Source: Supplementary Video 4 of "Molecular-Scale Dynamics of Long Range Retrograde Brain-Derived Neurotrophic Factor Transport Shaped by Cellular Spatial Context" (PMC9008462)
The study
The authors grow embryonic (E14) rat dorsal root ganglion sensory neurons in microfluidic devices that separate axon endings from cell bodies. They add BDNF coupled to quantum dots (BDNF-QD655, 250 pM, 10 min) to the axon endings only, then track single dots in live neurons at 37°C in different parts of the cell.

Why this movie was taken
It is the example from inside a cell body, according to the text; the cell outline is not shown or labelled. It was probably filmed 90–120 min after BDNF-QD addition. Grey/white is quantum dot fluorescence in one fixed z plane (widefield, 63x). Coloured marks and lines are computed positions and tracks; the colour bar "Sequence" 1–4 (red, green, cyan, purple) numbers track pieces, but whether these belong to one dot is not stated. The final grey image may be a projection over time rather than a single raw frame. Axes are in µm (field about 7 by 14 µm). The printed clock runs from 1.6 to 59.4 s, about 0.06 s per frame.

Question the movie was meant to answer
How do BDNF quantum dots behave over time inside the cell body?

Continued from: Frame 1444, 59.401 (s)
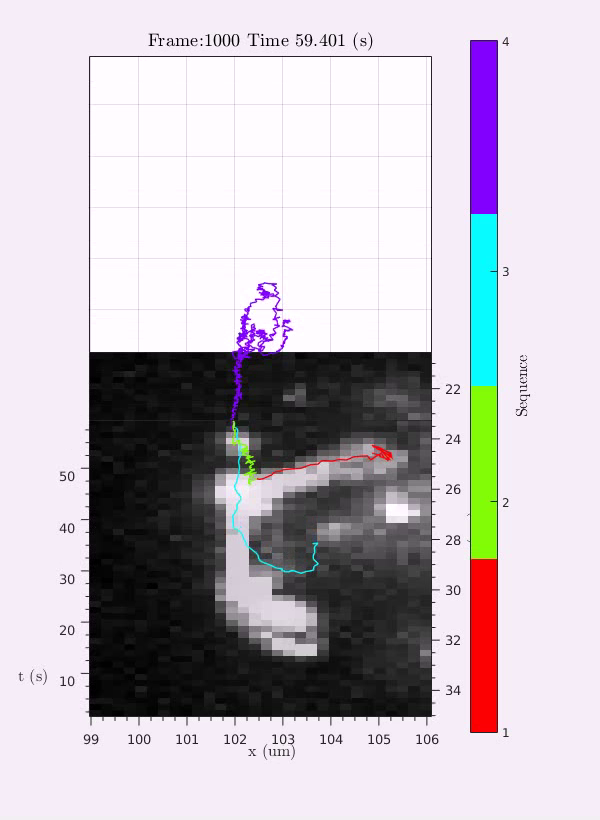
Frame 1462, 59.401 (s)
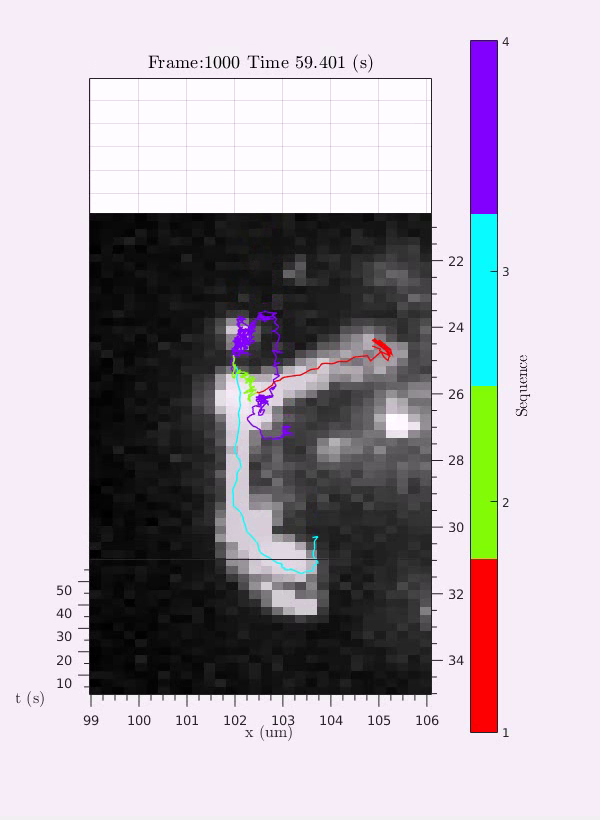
The neuron's BDNF cargo does nothing new: the clock is still 59.401 s. The fourth track's apparent slide along the field, and its looping shape, come mostly from the view tipping toward face-on.

This angle leaves sideways positions undistorted, so it can test whether both departing carriers used one track. Where the later carrier made its longest run, after its sideways shift near 42 s, its path lies about 0.7–0.8 µm from the runner's, too far for a single microtubule unless that microtubule itself moved. The carrier probably changed to a neighbouring track, then curved back toward the runner's route. Separate microtubules with a shared local orientation would explain both the spacing and the common direction.

The pooled signal ends in two limbs. Allowing for remaining tilt, the outer fits the runner's far turn and the inner fits the later carrier's parking. The runner was already fading as it doubled back, so it probably added little to the inner limb.

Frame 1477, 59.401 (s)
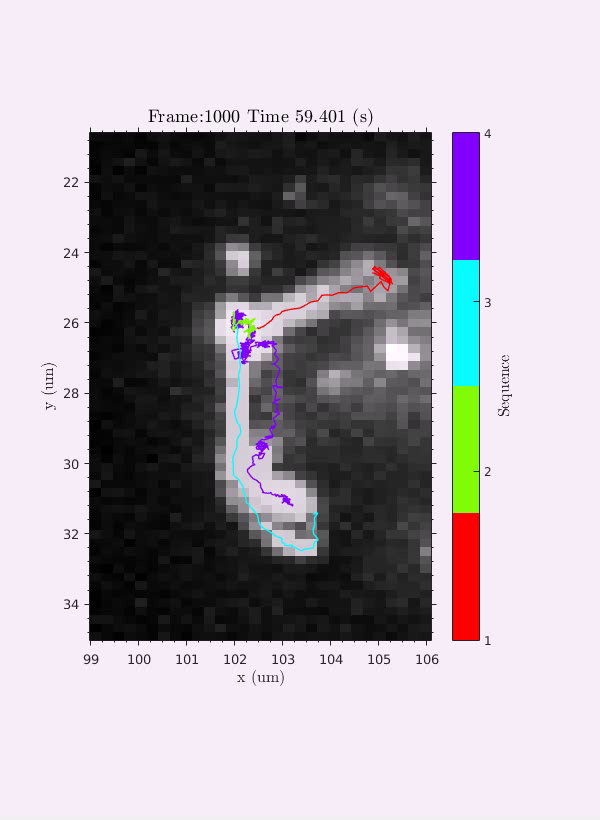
The neuron's BDNF cargo does nothing new: the clock is still 59.401 s, and the view has only returned to face-on, where tracks and pooled signal share the same plane. The later carrier moved about 1 µm along the field, stepped roughly 0.6 µm sideways, then ran parallel to the runner's route before curving toward it. The two paths stay about 0.7–0.8 µm apart midway, so separate microtubules with similar orientation remain the likelier explanation.

The runner's far turn matches the outer bright limb. The later carrier's parking lies within the inner one, which the runner's doubling back only touches at its edge, so the parked cargo probably supplied nearly all of that signal.

The bright mark beyond the meeting site is a separate compact spot, nearly 2 µm away across a dim gap. Cargo held there would fit, and no trail joins it to the site, so nothing shows that either departing carrier came from it.

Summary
Sensory neurons take up BDNF with its receptors at axon endings and, as known from other work, dynein carries it to the cell body in signalling endosomes. Here, BDNF-QD carriers inside the cell body alternate brief runs with long holding. One jitters, then crosses nearly 3 µm in about 1.4 s and reaches a second carrier by about 4.3 s. The two stay beside each other, separable for much of the time at 0.4–0.7 µm, until one departs at about 13.9 s along a hooked route of over 8 µm, at roughly 3 µm/s at first. It fades while still moving and is gone by 18.2 s. A dimmer carrier remains, held until about 31 s. It then shuttles about a micrometre, with quick advances and slow returns, sidesteps near 42 s, runs about 3.2 µm from 44.8 to 47.5 s and about 1 µm from 50 to 51.5 s, and is nearly stationary from 53 s to 59.4 s. Microtubule motors probably drive the runs and tethers or crowding the pauses, but neither is labelled. After 59.401 s only the display changes, pooling signal and turning the tracks to show time.

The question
The movie answers partly. BDNF quantum dots in the cell body switch between confinement, mostly within half to one micrometre, and directed runs of roughly 0.8–3 µm/s, similar to the 0.25–5 µm/s reported for endosomes in sensory axons (PMC4674899). Holding occupies most of the minute. The 1.6–18.2 s frames show arrival, pairing and separation; those from 31 to 59.4 s show shuttling, runs and parking. The side-on views at 59.401 s make this clearest, as narrow columns for holding and nearly flat lines for runs. Identity across track pieces stays uncertain, because signals overlap, blink and change focus. The third and fourth pieces are probably different carriers. One small field cannot show how typical this is, or what holds the cargo.

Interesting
1. Two carriers sit side by side for about 9 s, then part. Their spots stay separable for much of that time, which favours docking or a shared obstacle over fusion and fission. I am fairly sure they separate, unsure they touched. Two-colour BDNF dots with labelled Rab5 or Rab7 endosomes, imaged in three dimensions, could tell.

2. The later carrier runs in the runner's direction but 0.7–0.8 µm to one side, then curves toward its route. Neighbouring, similarly oriented microtubules could guide both. I am moderately sure of separate tracks. Live tubulin labelling would test this; EB3 comets would give polarity, and dynein or kinesin inhibition the motor.

3. Between 31 and 42 s the held carrier advances three times in about a second or less, then creeps back each time at about 0.2–0.3 µm/s. A motor pulling against an opposing motor or a drag-slowed tether could do this. Confidence is moderate for the last two cycles and low for the first, when the carrier was dim. Brighter cargo with labelled dynein, kinesin, ER and microtubules would test it.

